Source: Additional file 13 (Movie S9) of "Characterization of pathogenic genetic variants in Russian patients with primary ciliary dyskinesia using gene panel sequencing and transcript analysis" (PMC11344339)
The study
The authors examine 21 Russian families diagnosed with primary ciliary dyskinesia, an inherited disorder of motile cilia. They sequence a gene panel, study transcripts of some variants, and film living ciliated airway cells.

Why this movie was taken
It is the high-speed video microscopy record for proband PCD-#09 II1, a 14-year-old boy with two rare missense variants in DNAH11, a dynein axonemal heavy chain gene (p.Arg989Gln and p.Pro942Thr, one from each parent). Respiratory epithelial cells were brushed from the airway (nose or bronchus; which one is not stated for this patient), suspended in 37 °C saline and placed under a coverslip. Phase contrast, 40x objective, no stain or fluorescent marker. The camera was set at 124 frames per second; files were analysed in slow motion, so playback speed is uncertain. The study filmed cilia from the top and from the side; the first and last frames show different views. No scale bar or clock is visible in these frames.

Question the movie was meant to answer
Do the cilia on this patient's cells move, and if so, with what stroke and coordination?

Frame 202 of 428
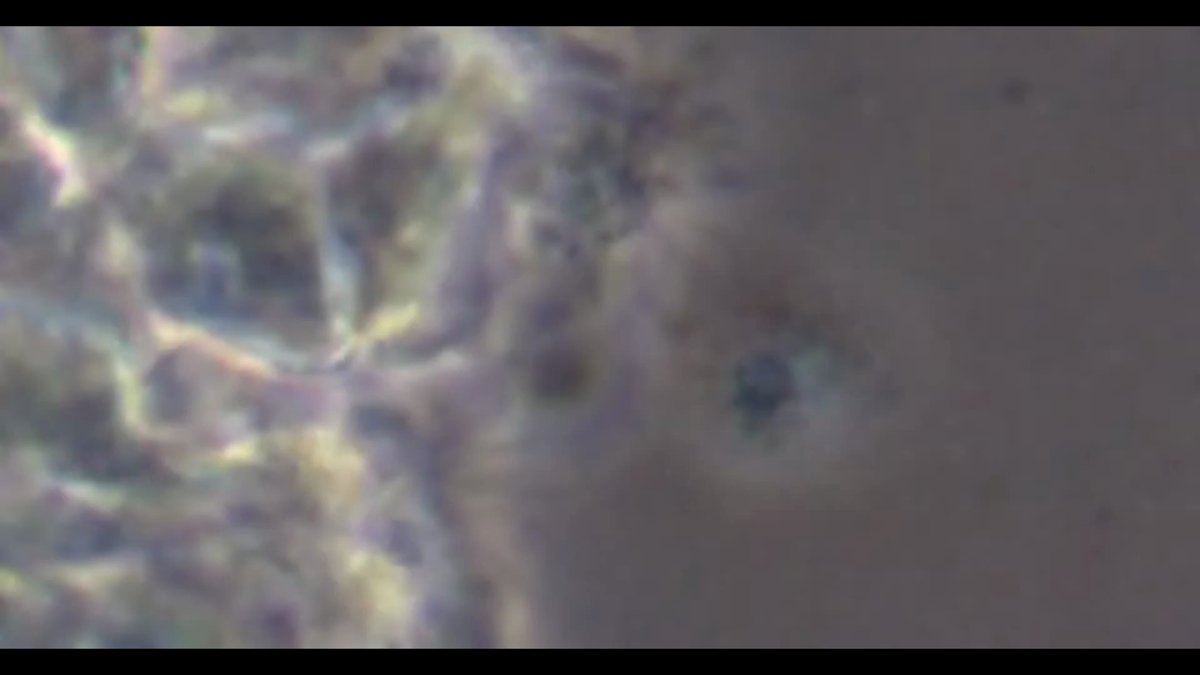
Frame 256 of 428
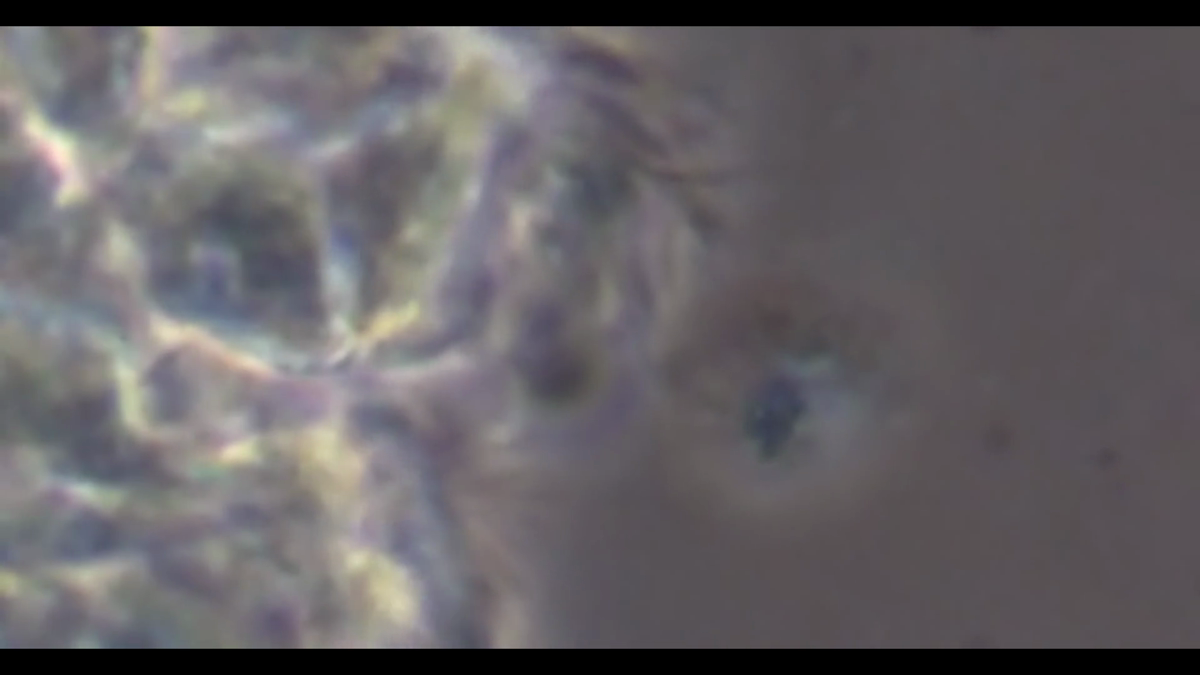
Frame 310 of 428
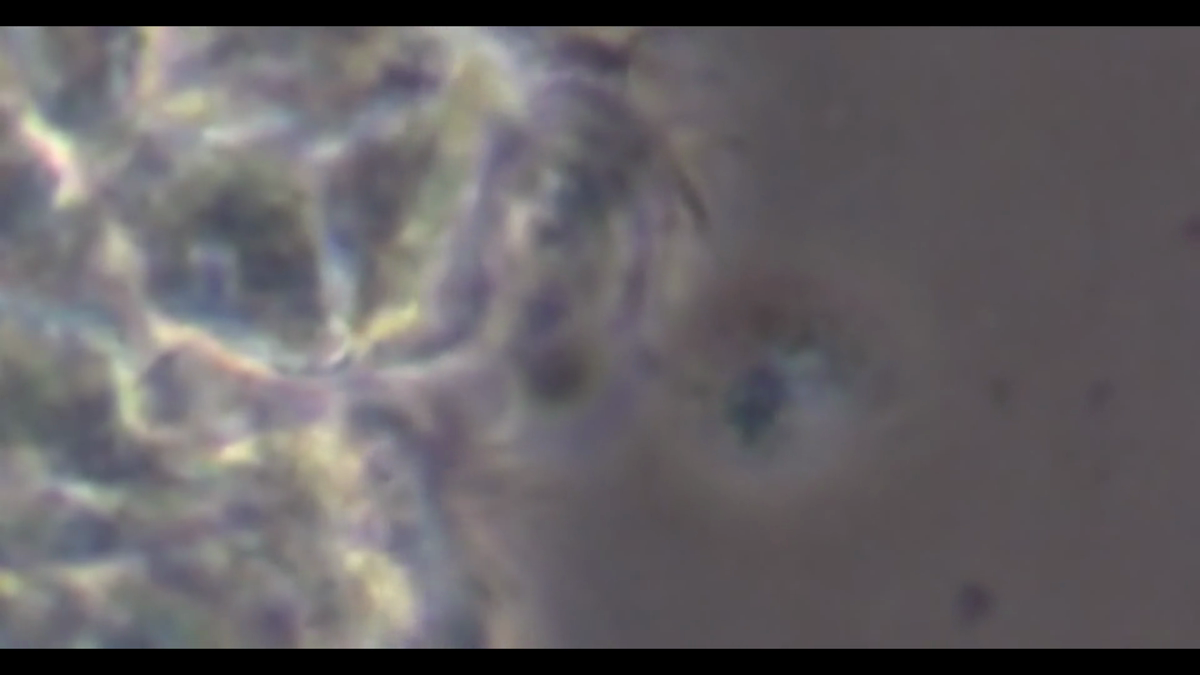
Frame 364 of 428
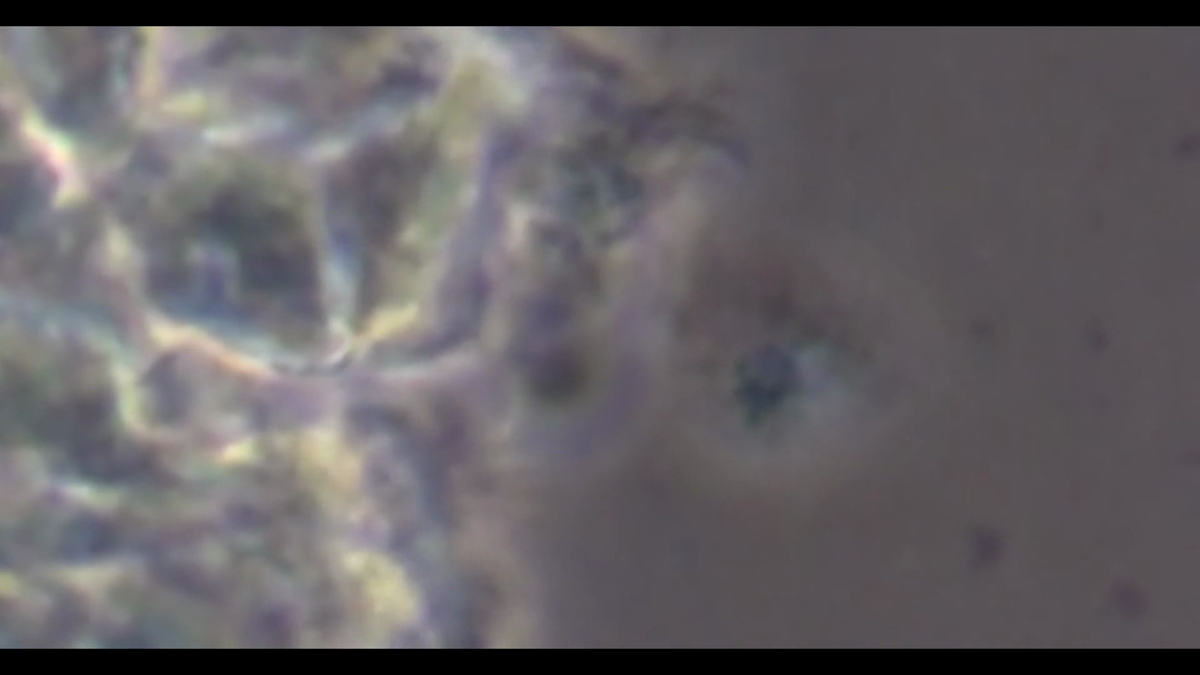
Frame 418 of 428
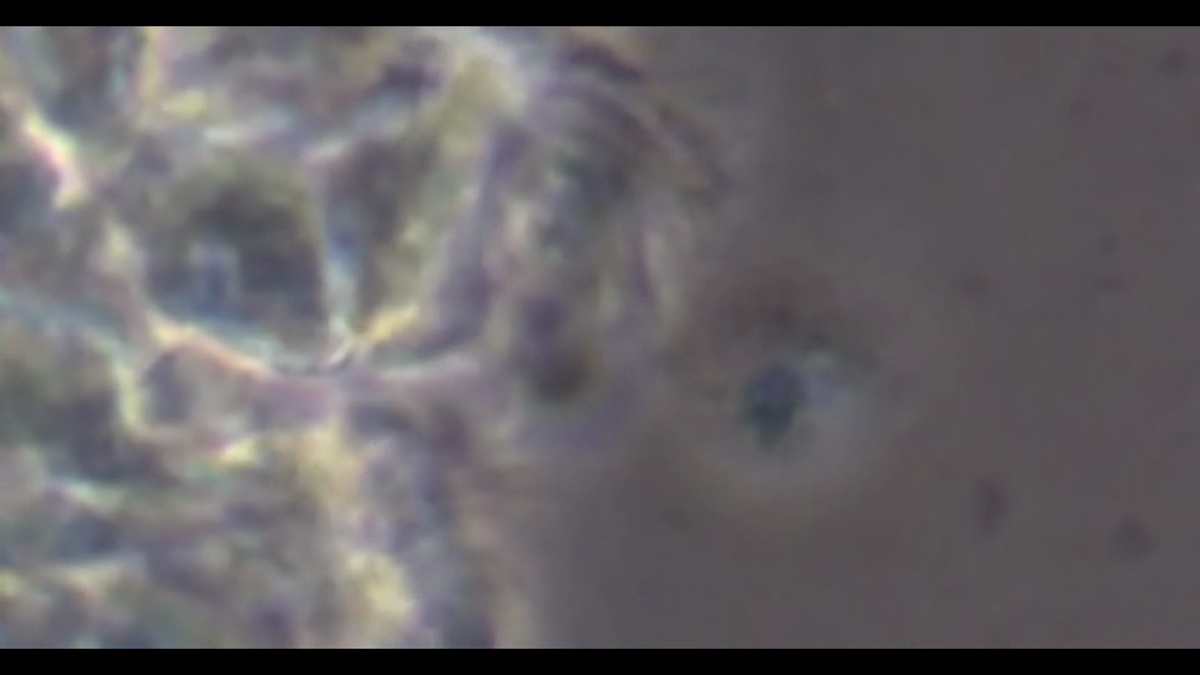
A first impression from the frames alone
One cell swings its cilia about once per second while neighbouring sites beat about 14 and 19 times per second. Seen: curved dark projections on the outer cell sweep toward its flank (202 to about 300), return (to about 364) and sweep again, while cell borders stay fixed. The notes measured about 0.94 cycles per second at camera rate, against 13.6 and 19 at the two nearby sites. The ratio of roughly 15 to 20 holds whatever the playback speed. Established: cilia of airway cells at 37 °C usually beat near 10 per second, and slowing from cold or low ATP should affect neighbours together. Inference: something local to this cell slows the beat, such as uneven retained outer-arm function, injury, low ATP, or cilia loaded by attached mucus or by the nearby body. The background describes the variants but does not predict such a cell-to-cell split.

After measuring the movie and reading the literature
Slow cilia beside patches flickering fifteenfold faster
At the edge of one patient's airway sample, the cilia of one outer cell (1 cell, about 1.5 cycles filmed) sweep widely about once a second while two nearby patches flicker about 14 and 19 times a second; the cause is untested.

What is missing comes first. No viability, ATP or dynein marker exists for this cell, no healthy control movie is listed, and only about one and a half slow cycles were filmed. The cause is therefore untested, and the claim covers one tuft and two fast sites in one of this movie's two clips.

Within that limit the observation holds. Several separate, curved projections on an outer cell sweep toward its flank, return and start again. Kymographs repeat after about 1.05 s; autocorrelation and a harmonic fit give 0.91-0.93 Hz, so 0.9-1.0 Hz. The clip repeats every fifth or sixth frame and the tissue trembles slightly near 14-15 and 19 Hz. With both corrected, two sharply bordered territories remain, at 13.6 and 18.9 Hz in both halves of the clip. They are blurred and lie over cell bodies, so that they are cilia of neighbouring cells is inferred.

A strong fast beat hidden on the slow cilia is ruled out: 0.63 grey levels, against 2.0-2.3 at the fast sites and 0.53 in distant tissue. Open fluid reads 0.20, so a weak one is not, and the slow stroke carries 3-11 Hz power. Sloshing is unlikely, since distant particles never reverse. A nearby body orbits at 0.70-0.74 Hz rather than 0.92; neither load nor simple carriage by flow is settled.

Of five other movies, one repeats it clearly: proband #20, no causal gene found, with a 1.6 Hz tuft beside 11.0 and 15.9 Hz. A DNAH5 movie shows a weaker gradient. Neither other DNAH11 movie shows it clearly, though drift makes #07 unjudgeable. The CFAP300 movie is nearly still. Slow signal in this movie's own first clip was left untraced.

The source paper groups #09 as predominantly paralysed or hyperkinetic and uses 'mosaic' only for #20; Fig. 1 and Additional file 4 do not show #09. The nearest opened work describes mixed motility and sampling damage in brushings and 0.78 Hz beating in an ODAD1 patient. What is left as new is only a measured slow/fast pair in the same frames.

My reading is a damaged or energy-poor edge cell, about 50%. Against it stand the wide smooth stroke and the absence of visible damage. A genotype-driven split is about 17%, weakened by the repeat in another patient. Viability dye, ATP imaging, or regrowth with same-cell DNAH11 staining would decide.

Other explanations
1) Cell-to-cell difference in retained dynein function from the DNAH11 variants: about 17%. For: one DNAH11 genotype gave static to hyperkinetic cilia (PMC7690114). Against: that was between siblings; 0 of 2 other DNAH11 movies show a clear slow tuft (one of them unjudgeable), and 1 movie without a found gene does.
2) Load by mucus or the nearby body: about 13%. For: the body orbits, about 12 px each way, r 0.71 and -0.61 with the two main cilia components. Against: its best fit is 0.70-0.74 Hz, not 0.92 (on so few cycles neither locking nor independence is shown); no tether is seen; tips swing widely.
3) Different state, signalling or maturity of the cell: about 12%, untested.
4) Passive sloshing, drift or mucus thread: about 4%. Far particles drift without reversing each second; several strands bend separately.
5) Playback, splice or decimation: about 4% as a cause of the split, since all sites share frames. If the file was decimated before retiming, absolute Hz would be wrong and the fast values could be aliased, which would change the ratios too; smooth cycles and harmonics to 57 Hz argue against this without excluding it.

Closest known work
Nearest: PMC3934921 (opened): PCD brushings with static and twitching cilia together, mean CBF 7.28, range 0-18.6 Hz; sampling causes secondary dyskinesia. Same: mixed motility within a brushing. Left as new: only a measured slow/fast pair in the same frames (1 tuft here, 1 in #20).
PMC10651219 (opened): ODAD1 patient, 0.78 ± 0.56 Hz against 11.99 in controls. Same: about 1 Hz in PCD. Differs: patient-level, other gene.
PMC7690114 (opened): DNAH11 pattern from static to hyperkinetic, between siblings.
PMC8471803 (opened): review citing Thomas et al. 2009, disrupted epithelium slower; original not found by my search and not read.
PMC8305583 (opened): values below 7 Hz and very heterogeneous fields discarded.
PMC10394421 (opened): frequency maps for heterogeneous samples; no such pair in passages read.
PMC11344339 (source, opened): 'mosaic' for #20 only.

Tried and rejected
Frequency maps with repeated frames left in, replaced by de-duplicated, stabilised ones. Tissue shaking as the whole source of the fast sites: rejected. Sloshing: rejected by particle tracks. A strong hidden fast beat on the slow tips: rejected; a weak one is not. First maps of other movies had too high a threshold, redone with the main movie as positive control. Left open: the first clip of the main movie has strong sub-3 Hz signal low in the frame (maximum amplitude 15.8, above the second clip's 13.2). I did not trace it by kymograph; the clip has black side bars and uncertain timing, and my 0.5 grey-level repeat cut in a check was unsuitable there, since its median step is only 0.10. It is counted neither for nor against.

